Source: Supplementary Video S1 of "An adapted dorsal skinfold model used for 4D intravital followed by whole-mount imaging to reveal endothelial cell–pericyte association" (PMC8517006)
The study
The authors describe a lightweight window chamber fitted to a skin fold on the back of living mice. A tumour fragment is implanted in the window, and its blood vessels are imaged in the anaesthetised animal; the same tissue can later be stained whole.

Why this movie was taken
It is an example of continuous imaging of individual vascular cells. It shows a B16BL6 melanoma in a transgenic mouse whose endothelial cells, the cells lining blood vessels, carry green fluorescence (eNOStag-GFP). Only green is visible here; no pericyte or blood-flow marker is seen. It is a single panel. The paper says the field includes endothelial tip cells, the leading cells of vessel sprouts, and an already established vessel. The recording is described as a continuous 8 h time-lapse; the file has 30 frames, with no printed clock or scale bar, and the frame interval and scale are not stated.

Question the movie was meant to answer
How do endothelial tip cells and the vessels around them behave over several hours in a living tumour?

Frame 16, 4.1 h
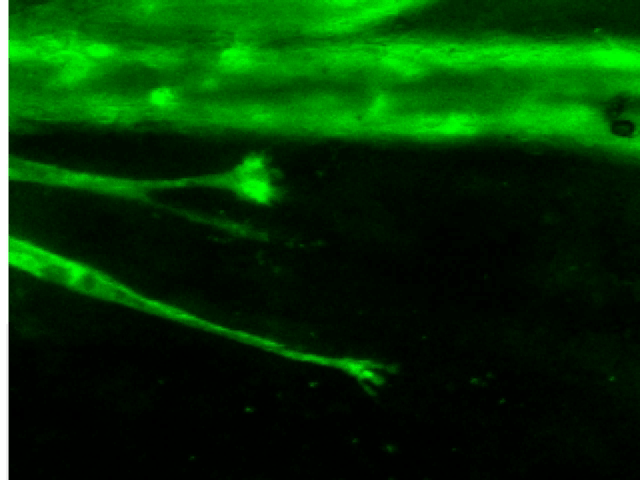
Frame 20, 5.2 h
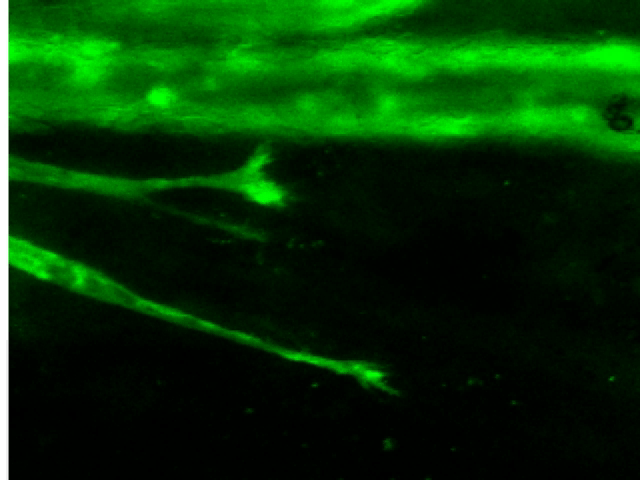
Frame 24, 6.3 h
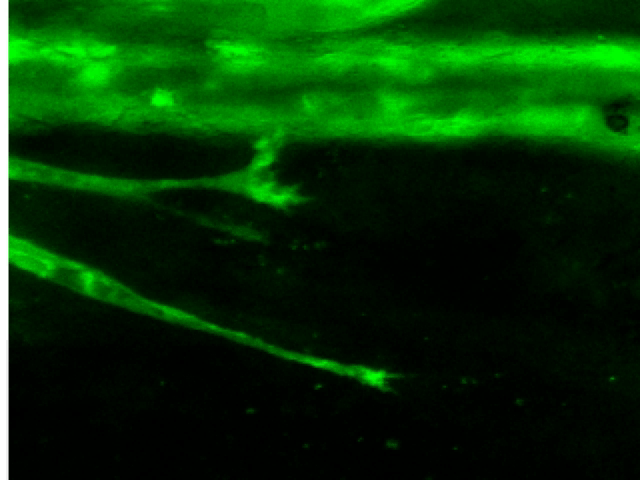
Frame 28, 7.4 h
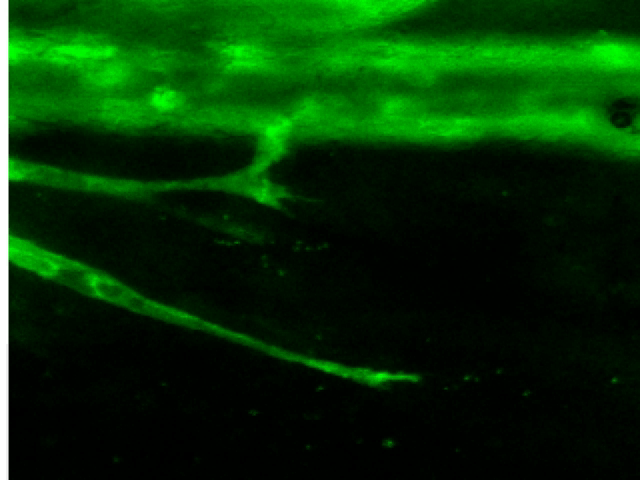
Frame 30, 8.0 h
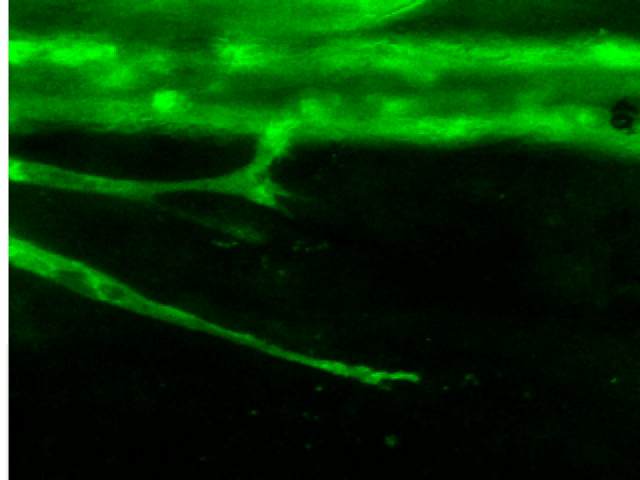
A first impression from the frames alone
A tip cell turns sideways onto an older vessel that sends nothing to meet it. The tip cell splits into two arms. One turns steeply away from the sprout axis, reaches the wall at about 5.8-6.3 h, overlaps it by 7.2 h and is still there at 8.0 h. No protrusion from the wall is seen. Anastomosis between sprouts is often described as meeting tip cells; here the approach is visibly one-sided (frames). Inference: the sprout may be attaching to the side of a mature vessel, though it could be crawling over or under it.

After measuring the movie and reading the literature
Vessel sprout reaches sideways to an older vessel
In a living mouse melanoma, one growing blood-vessel sprout sends an arm sideways until it overlaps an older vessel with no visible outgrowth of its own, an event the authors themselves describe as re-connecting; whether the two truly join cannot be seen.

What cannot be tested comes first. The movie has one colour, no depth information, no junction marker and no blood tracer, so neither attachment nor fusion can be demonstrated. There is 1 contact event, made by 1 of the 3 sprout ends in the field, and the one other movie offers no second case.

The visible part of the claim holds. The sprout's upper tip spreads into a fan and by about frames 16-18 has two arms, one along the sprout axis and one turned steeply towards the large vessel. The upper arm advances haltingly: it comes close at frame 18, draws back at frames 19-20, and becomes optically continuous with the wall at frame 22, about 5.8 h. The darkest point on the path rises from 17-32 grey levels before frame 17 to 137 at frame 22 and stays above 100 in all later frames. Drift is too small and too early to explain this. A bright patch then builds up on the wall without a similar rise to either side.

"Sends nothing to meet it" holds only to a limit. Artificial outgrowths 6 px tall are recovered by the same measurement, 3-4 px ones are not reliably so. One 3.3-px irregularity at frame 19 exceeds the scatter elsewhere on the wall in that frame, and the last few pixels closed between two frames. A fine filopodium from the wall is possible.

After contact the other arm shortens while the separate lower sprout keeps advancing. I first read its dimming as material moving to the contact. A control speaks against that: the lower sprout's tip, touching nothing, lost a similar fraction of summed signal (0.63 against 0.66). That reading is withdrawn.

The likeliest explanation, at about 65%, is attachment of the tip cell to the side of the older vessel as an early step of anastomosis: the arm ends as a broad foot and stays for 2.2 h. Crawling over or under the vessel is the main rival, at about 25%; the paper's stills are 70 µm projections, and a projection could hide a gap.

The event is stated in the source, which says tip cells in this video are "branching off and re-connecting with an already established vessel". I recognised this field in none of the figures viewed. Sprouts joining existing vessels are documented in zebrafish and in mouse cornea; this group's earlier tumour example was two-sided. This is a real, well-timed example of an ordinary event.

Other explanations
1. Crawling over or under the vessel without a junction: about 25%. For: the patch extends into the vessel outline; stills in this paper are 70 µm maximal projections, and if S1 is one too, which is not stated, a depth gap would be hidden. Against: it did not cross the vessel in 2.2 h and broadened at the margin.
2. Adhesive but transient contact that would later detach: about 8%. For: the pull-back at frames 19-20, before contact. Against: no loss in 9 of 9 frames after contact.
3. Drift, focus or display artefact: about 2%. Against: drift at most 2.6 px and mostly before the approach; no saturation at the contact; wall controls do not rise similarly.
4. A small wall protrusion took part (modifier of the best explanation): about 20%. For: 3.3-px residual at frame 19 and the 17-min blind interval. Against: nothing of 6 px or more.

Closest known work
Nearest: PMC8517006 (source, opened): same movie and same event. Nothing is left as new except frame timing and a bounded statement on sidedness, from 1 event.
PMC3795766 (opened passages): zebrafish eye; a sprout connects to a previously perfused multicellular tube, giving a Y-shaped branch, with flow entering afterwards. Same kind of event; embryonic, with flow and nuclei tracked.
PMC12702683 (opened passages): zebrafish hindbrain tip cells extend and retract several protrusions, then go directly to lumenised targets; separates sprout-to-vessel from sprout-to-sprout anastomosis; Cxcr4a/Cxcl12b needed. Differs in species and tissue.
PMC6045577 (opened passages): wounded mouse cornea; sprouts "extend to connect to adjacent vessels", daily imaging. Mammalian, not tumour.
PMC6018425 (same group, opened passages): tumour sprouts connecting with other sprouts; in anastomosis, endothelial cells from opposite vessels move towards each other (0, 6, 12, 24 h). Two-sided.
PMC8380458 (opened passages): anastomosis by contact of neighbouring sprouts through tip-cell filopodia. PMC7387577 (review, opened passages): mentions secondary sprout anastomosis in zebrafish.

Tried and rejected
Drift, saturation at the contact and general wall brightening rejected as causes. Wall bulge before contact: sought with synthetic outgrowths as positive controls; none of 6 px or more, smaller ones below the limit. My earlier reading that contact shifts fluorescence from the other arm is withdrawn: a non-contacting sprout tip lost a similar summed signal. An earlier box meant for the lower sprout lay outside it and was discarded. The column-wise wall edge follows the arm after contact and is unusable there. Video S2 gave no second case. No micrometre conversion: no scale exists.

